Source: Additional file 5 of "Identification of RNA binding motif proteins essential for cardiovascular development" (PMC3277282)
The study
The authors inject morpholino antisense oligonucleotides into 1-2 cell zebrafish embryos to lower expression of two genes encoding predicted RNA-binding proteins, rbm24a and rbm24b, and examine the heart and blood vessels over the following days.

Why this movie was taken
It is the uninjected control at 72 hours post fertilization (hpf), to be compared with movies of rbm24a and rbm24b morpholino-injected embryos at the same age. Similar sets were filmed at 48 and 96 hpf. A single live embryo is seen from the side (lateral view), in one panel. The image is greyscale and looks like transmitted light; no fluorescent marker is mentioned for this movie. The paper's standard fish are the AB strain, though the strain is not stated for this file. The caption calls it a digital video (time-lapse); the file has 15 frames. No frame interval, playback speed or scale is given, and no clock or scale bar is visible in the frames supplied.

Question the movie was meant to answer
What are the shape and beating of the heart in an uninjected embryo at 72 hpf, and can blood flow be seen?

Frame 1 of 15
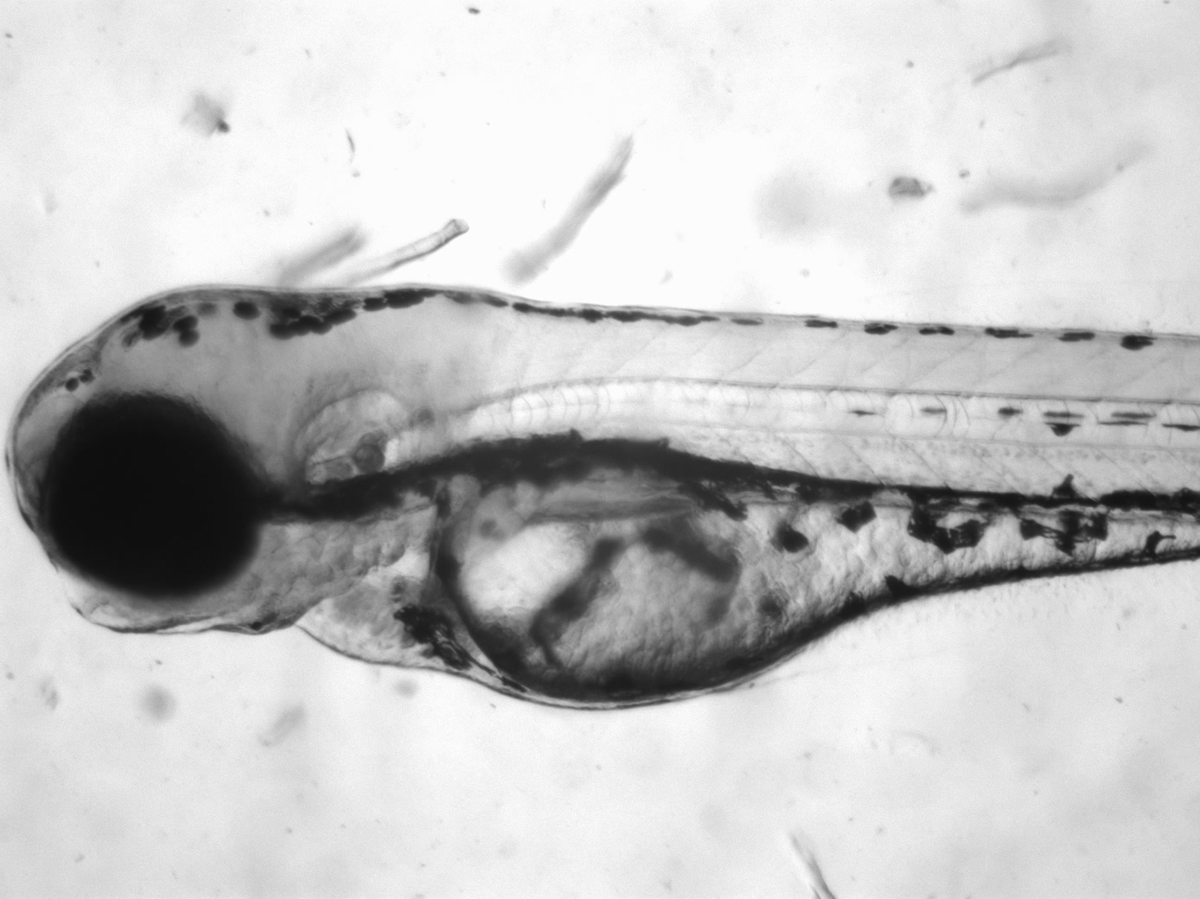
This embryo's circulation is a closed loop driven by a two-chambered heart beneath the head, against the front of the yolk. At 72 hpf in zebrafish, blood returning over the yolk and from the body veins enters the sinus venosus and atrium, crosses the atrioventricular canal into the ventricle, and leaves through the outflow tract to the aortic arches and dorsal aorta. Cardiomyocyte sarcomeres supply the force, and looping has placed the chambers largely side by side, so they overlap in lateral view. Rbm24 proteins are predicted to bind RNA; in other work RBM24 controls muscle splicing and sarcomere assembly. This uninjected embryo sets the baseline for heart shape, beating and flow against which the morphants will be judged.

The embryo looks healthy, with a straight trunk, vacuolated notochord, chevron-shaped myotomes, an ear with otoliths and a partly consumed yolk. Its pericardium fits closely around the heart, with none of the ballooning that accompanies cardiac failure, suggesting that fluid balance is maintained. Grey tissue in the cavity is probably mostly ventricle toward the front, but melanophores and overlapping tissue hide the atrial boundary. One frame cannot reveal the beat phase or moving blood cells, so contraction and flow remain to be tested.

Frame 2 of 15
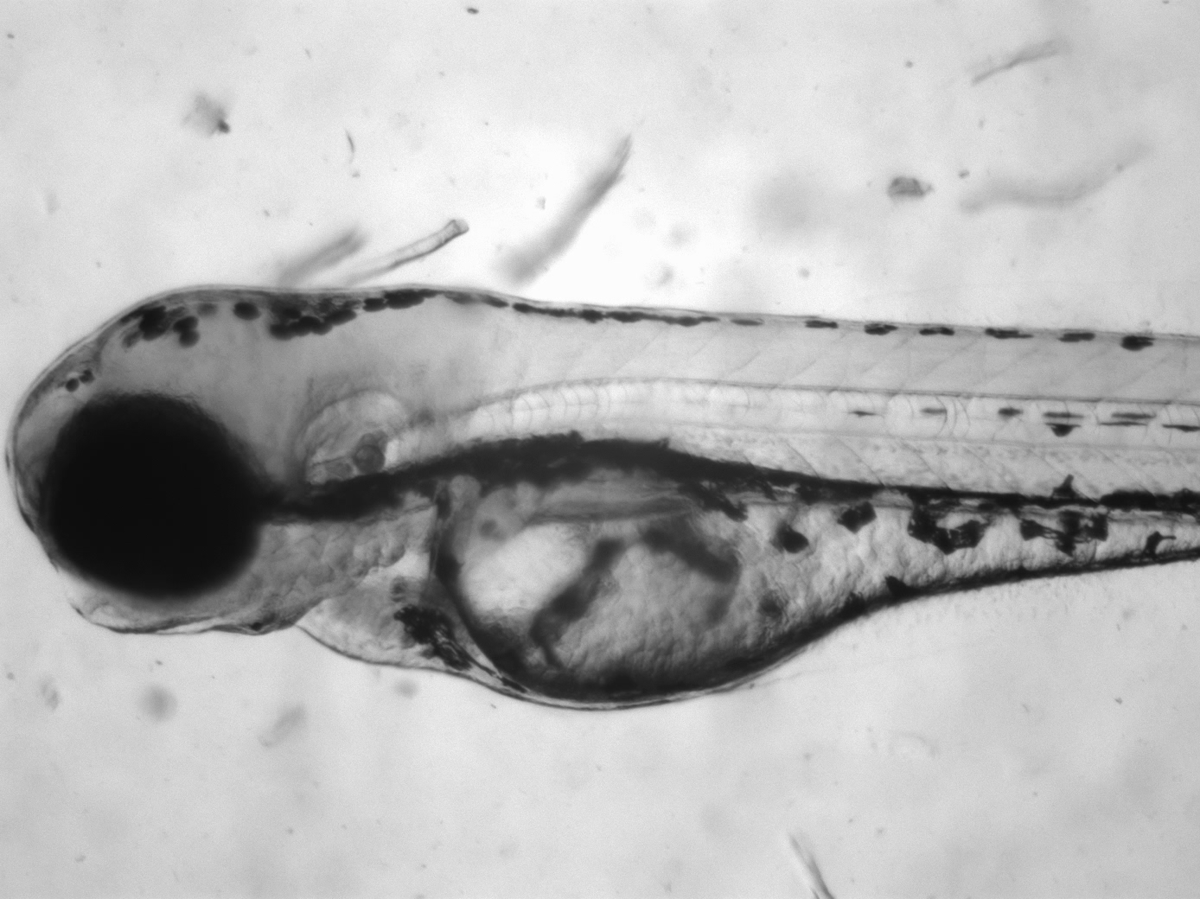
Blood is circulating through the trunk, driven by a heart that itself changes only a little over this interval. Just below the notochord, in the position of the dorsal aorta, and in the broader posterior cardinal vein beneath it, small dark grains, probably mostly red cells, sit at different places in the two frames. Changes of the same kind mark fine vessels between the myotomes, over the eye and across the flank of the yolk, while the myotome muscle around them stays put. The whole image also dims, but dimming cannot rearrange grains inside narrow vessels. Two frames show that the cells move, not which way; in zebrafish the aorta carries blood toward the tail and the cardinal vein returns it.

In the pericardial cavity, smooth grey tissue lies against the jaw side in both frames, so the two catch similar phases of the beat. Hearts at this age beat nearly three times a second (about 171 per minute at 72 hpf, PMC13262856). The frame interval is unknown, so neighbouring frames need not belong to the same beat. The pericardium remains close-fitting.

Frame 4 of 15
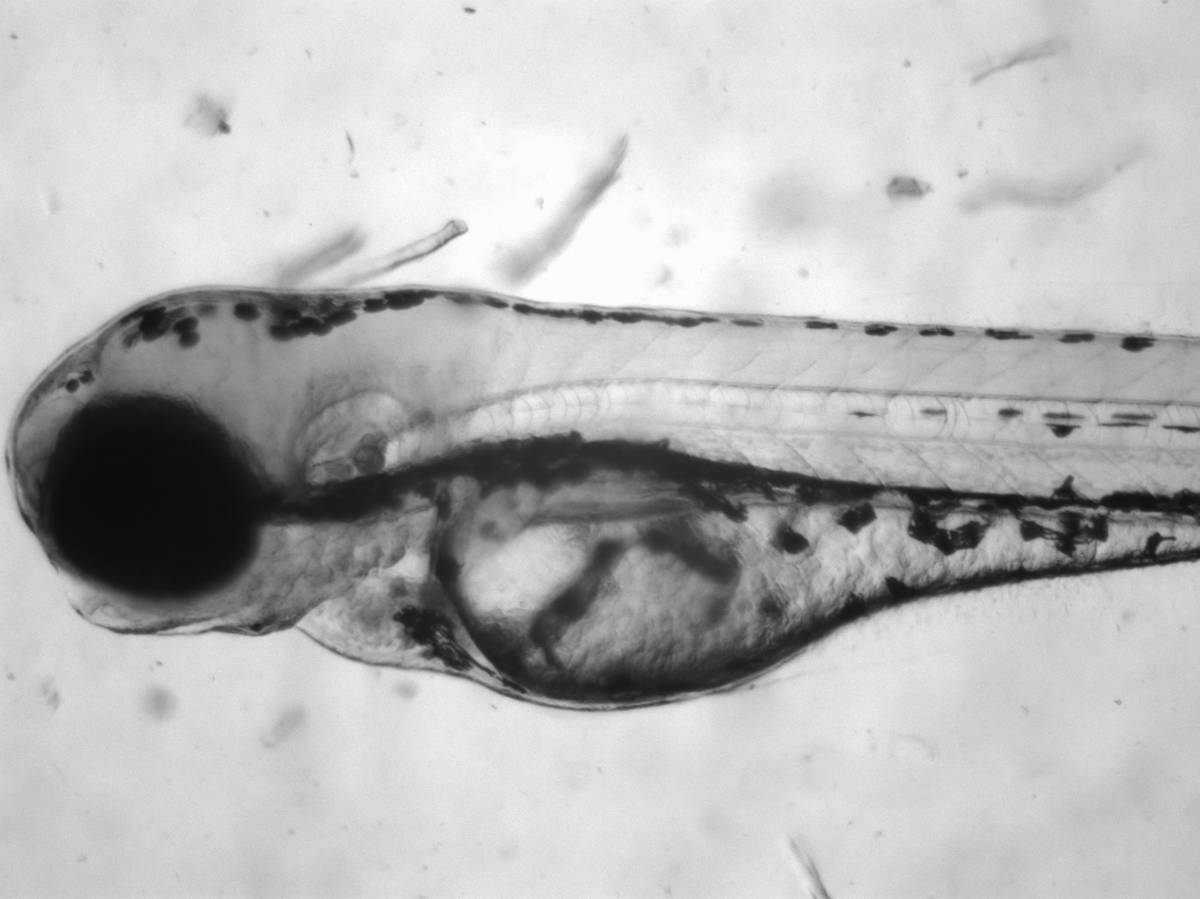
Blood is shifting within the heart, and the chamber takes a clearly different shape by frame 4. In frames 2 and 3 smooth grey tissue fills the upper part of the cavity, toward the jaw. By frame 4 that part has become paler and a dark, blurred patch has gathered lower down, immediately in front of the pericardial melanophores. The neighbouring jaw tissue keeps its brightness, so general dimming or body movement does not explain the change. Cardiomyocyte relaxation that lets blood rush into a chamber would give a soft-edged patch like this, because moving red cells smear during the exposure; a thickened wall passing through focus could look similar. The patch may lie in the ventricle or near the atrioventricular canal, and overlap prevents a firm choice.

The vessels carry blood throughout. Cells in the dorsal aorta and cardinal vein are rearranged in every frame, and those in the aorta stay short and crisp, so arterial flow is probably slow in this phase, as expected when the ventricle is not ejecting. The pericardium remains close-fitting.

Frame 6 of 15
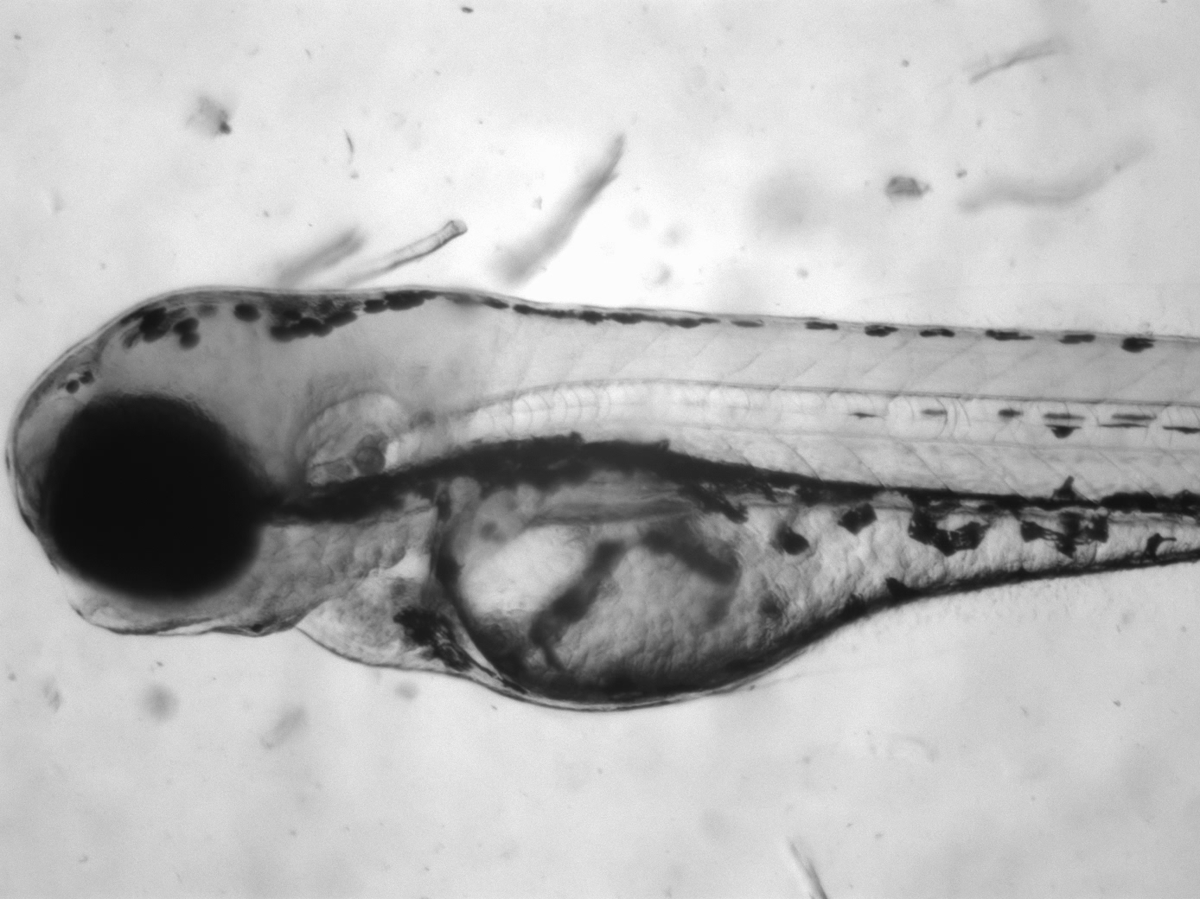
The heart now holds a chamber full of blood whose cells can be seen as separate grains. The blurred dark patch of frame 4 fades in frame 5, and by frame 6 a rounded, mottled area occupies the space in front of the pericardial melanophores. The mottling is coarse and changes between frames, so it is probably blood cells moving slowly enough not to smear, as in a chamber that has filled and is not yet emptying quickly. The loss of the patch shows that it belonged to a phase of the beat rather than to a fixed structure. The chamber is probably the ventricle, given its position toward the front, but no atrioventricular boundary can be drawn.

Blood continues to move in the dorsal aorta and cardinal vein, where the cells are rearranged in each frame. Aortic cells look slightly longer along the vessel by frame 6 than in frame 4, while venous cells keep their length. This hints that arterial flow is starting to speed up, though the step is small. The pericardium remains snug, with no sign of fluid building up.

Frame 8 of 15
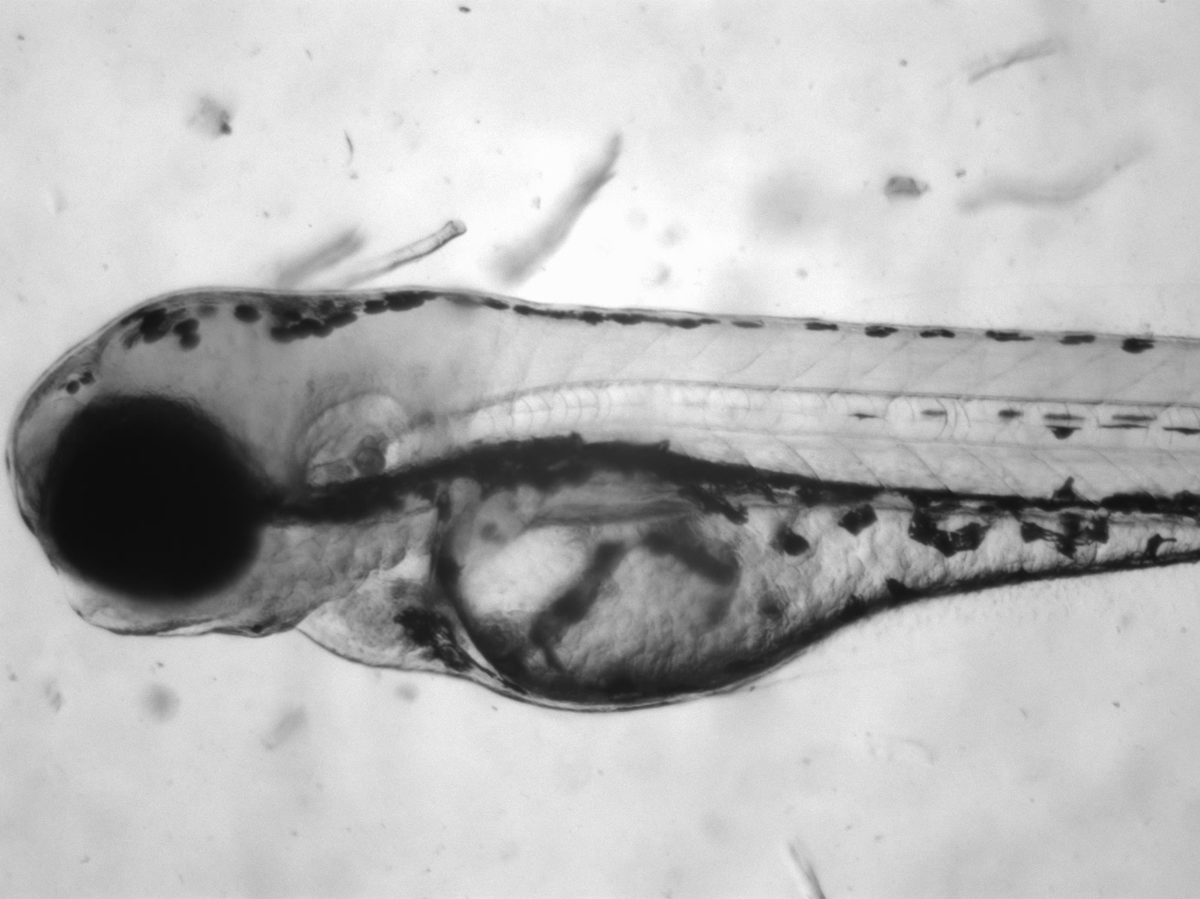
Arterial blood is speeding up: by frame 8 the cells in the dorsal aorta are no longer round but drawn out into faint streaks along the vessel, about 1.6 times as long as at frame 2. Cells in the cardinal vein just below remain short and distinct, so lost focus or embryo movement cannot account for the streaks. Faster cells travel further during one exposure, and a fast artery beside a steadier vein is what ventricular ejection should produce, since the pulse is damped by the small vessels before blood reaches the veins.

The heart itself changes little. The rounded, mottled chamber in front of the pericardial melanophores keeps about the same brightness, with separate blood cells still visible inside it. Meanwhile the narrow space between the melanophores and the yolk, where the inflow lies in zebrafish, becomes paler, perhaps because blood or a wall has left that part of the light path.

The broad dark bands over the yolk keep their shape and show no moving grains, so they are probably out-of-focus melanophores rather than channels of blood. Blood does move in thin vessels looping across the yolk nearby.

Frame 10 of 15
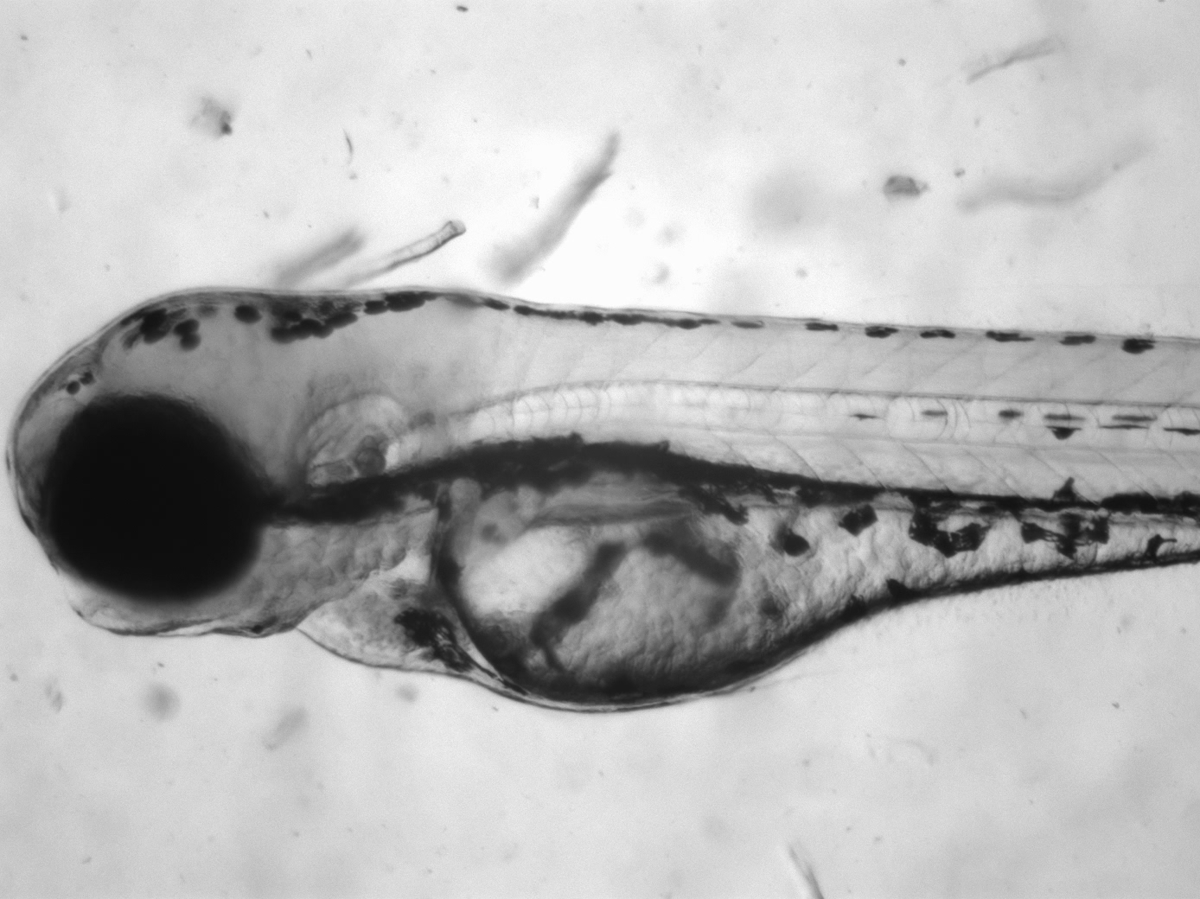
The ventricle is probably ejecting, because flow in the dorsal aorta is fast while the vein below it runs steadily. Aortic cells appear as long faint streaks, by frame 10 about twice as long as at frame 2, whereas cells in the cardinal vein keep their short, distinct outlines. In the heart the mottled, blood-filled area is still rounded at frame 9 and becomes finer and less distinct by frame 10, with only slight darkening toward the jaw. Cells leaving the chamber or beginning to move faster would both soften the mottling, so the heart frames alone do not prove emptying; the aorta supplies the stronger evidence.

The myotomes and jaw do not twitch, so skeletal muscle is not driving this pulse. The zebrafish heartbeat is set by pacemaker cells in a ring where the sinus venosus meets the atrium (PMC3473062), and needs no body movement.

Blood cells are also rearranged in the vessels between the myotomes and in the thin loop across the yolk, which matches the subintestinal vessels. Cardiac output therefore reaches the small vessels too. The pericardium stays snug.

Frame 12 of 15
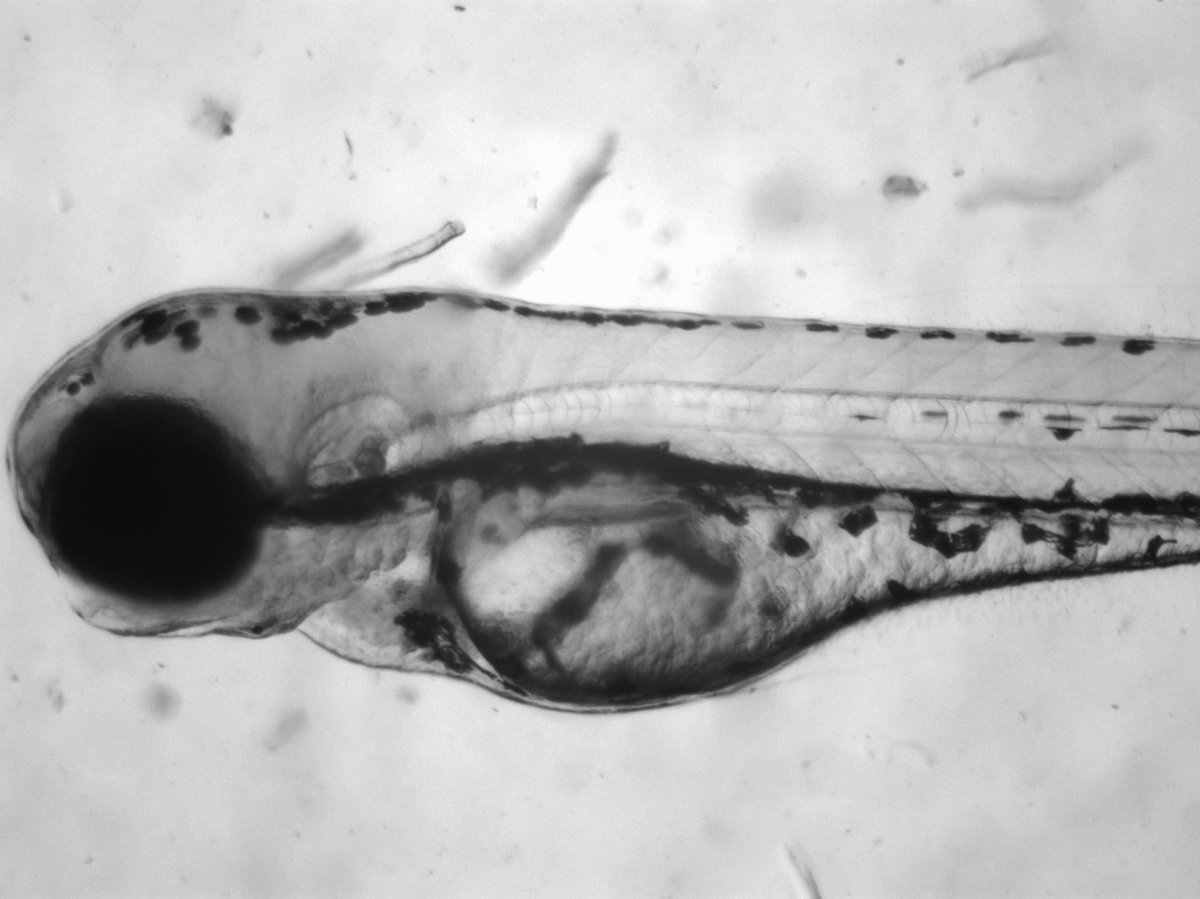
The aortic pulse reaches its height and begins to ease. At frame 11 the cells in the dorsal aorta form their longest streaks so far, more than twice their length at frame 2, and at frame 12 the streaks are somewhat shorter. Cells in the cardinal vein stay short and distinct, so the change belongs to the artery, as expected for blood driven by ventricular systole.

The heart changes with it. The separate grains seen at frame 10 have largely gone by frame 12, leaving smoother tissue. The area in front of the pericardial melanophores is paler, while the part toward the jaw is a little darker. A chamber that has lost much of its blood, so that contracted wall makes up more of what is seen, would look like this. Red cells moving too fast to be resolved could contribute. Together with the aortic streaks, emptying of the ventricle is the likelier reading, although overlap still hides the atrium. The small dark spot just above the melanophores has been there in every frame and is a standing structure, not blood arriving.

The pericardium remains snug.

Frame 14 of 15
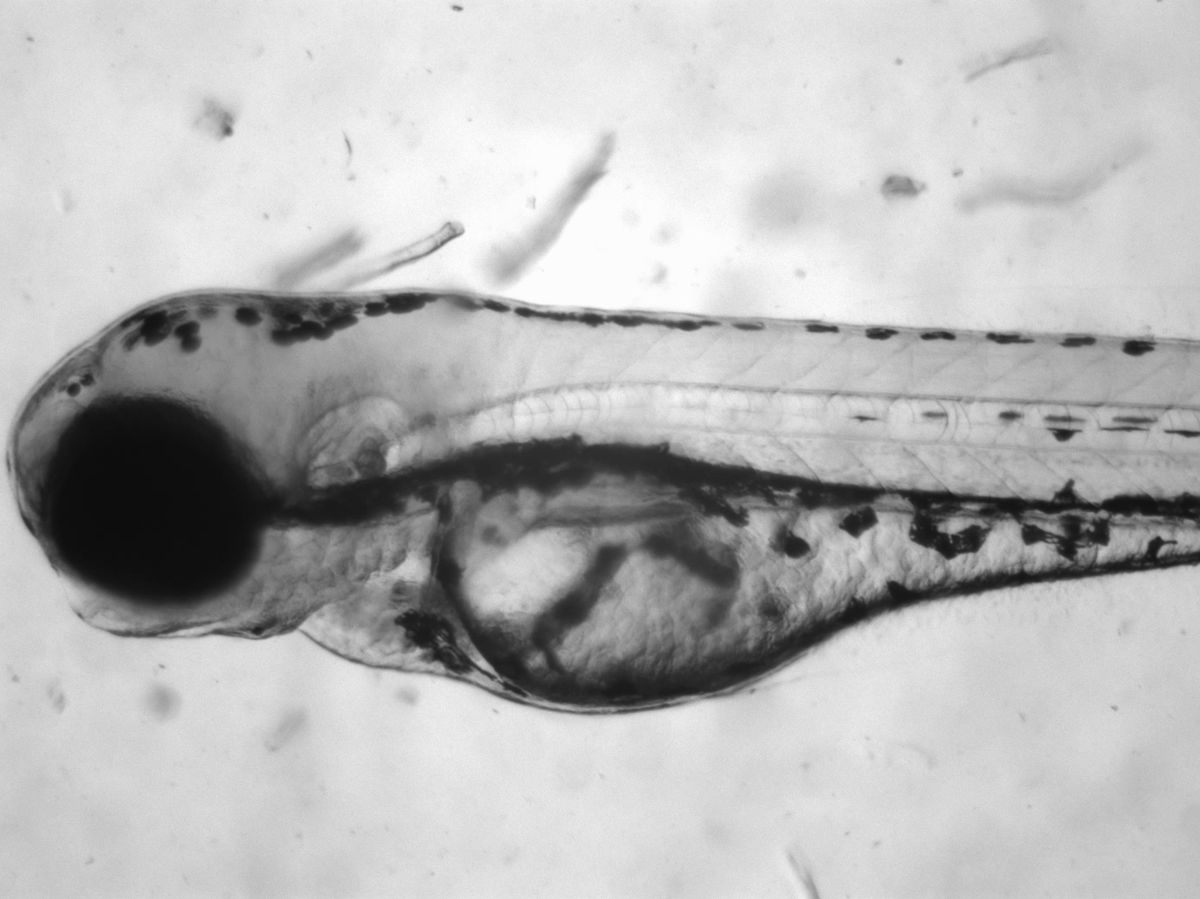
The heart returns to the phase in which the movie began, completing one apparent cycle. By frame 13 smooth grey tissue again gathers toward the jaw, with paler, streaky tissue between it and the pericardial melanophores; frames 13 and 14 resemble frames 1 and 2 and are unlike the mottled, blood-filled frames 5 to 10. The compact smooth tissue is probably a contracted ventricle holding little blood.

The aorta completes its cycle with the heart. At frame 13 its cells lose their streaks and become short and crisp again, as they were at frame 2, and they stay so at frame 14. Arterial flow has therefore slowed, while the vein continues unchanged. This shared return is stronger evidence for a pumping heart than wall movement alone, because the chamber and the vessel it feeds go round together.

The sequence takes about 11 to 12 frames to repeat. That is not a heart rate: the interval is unknown, and single cells cannot be matched from one frame to the next, so whole beats may pass between frames. The pericardium remains snug.

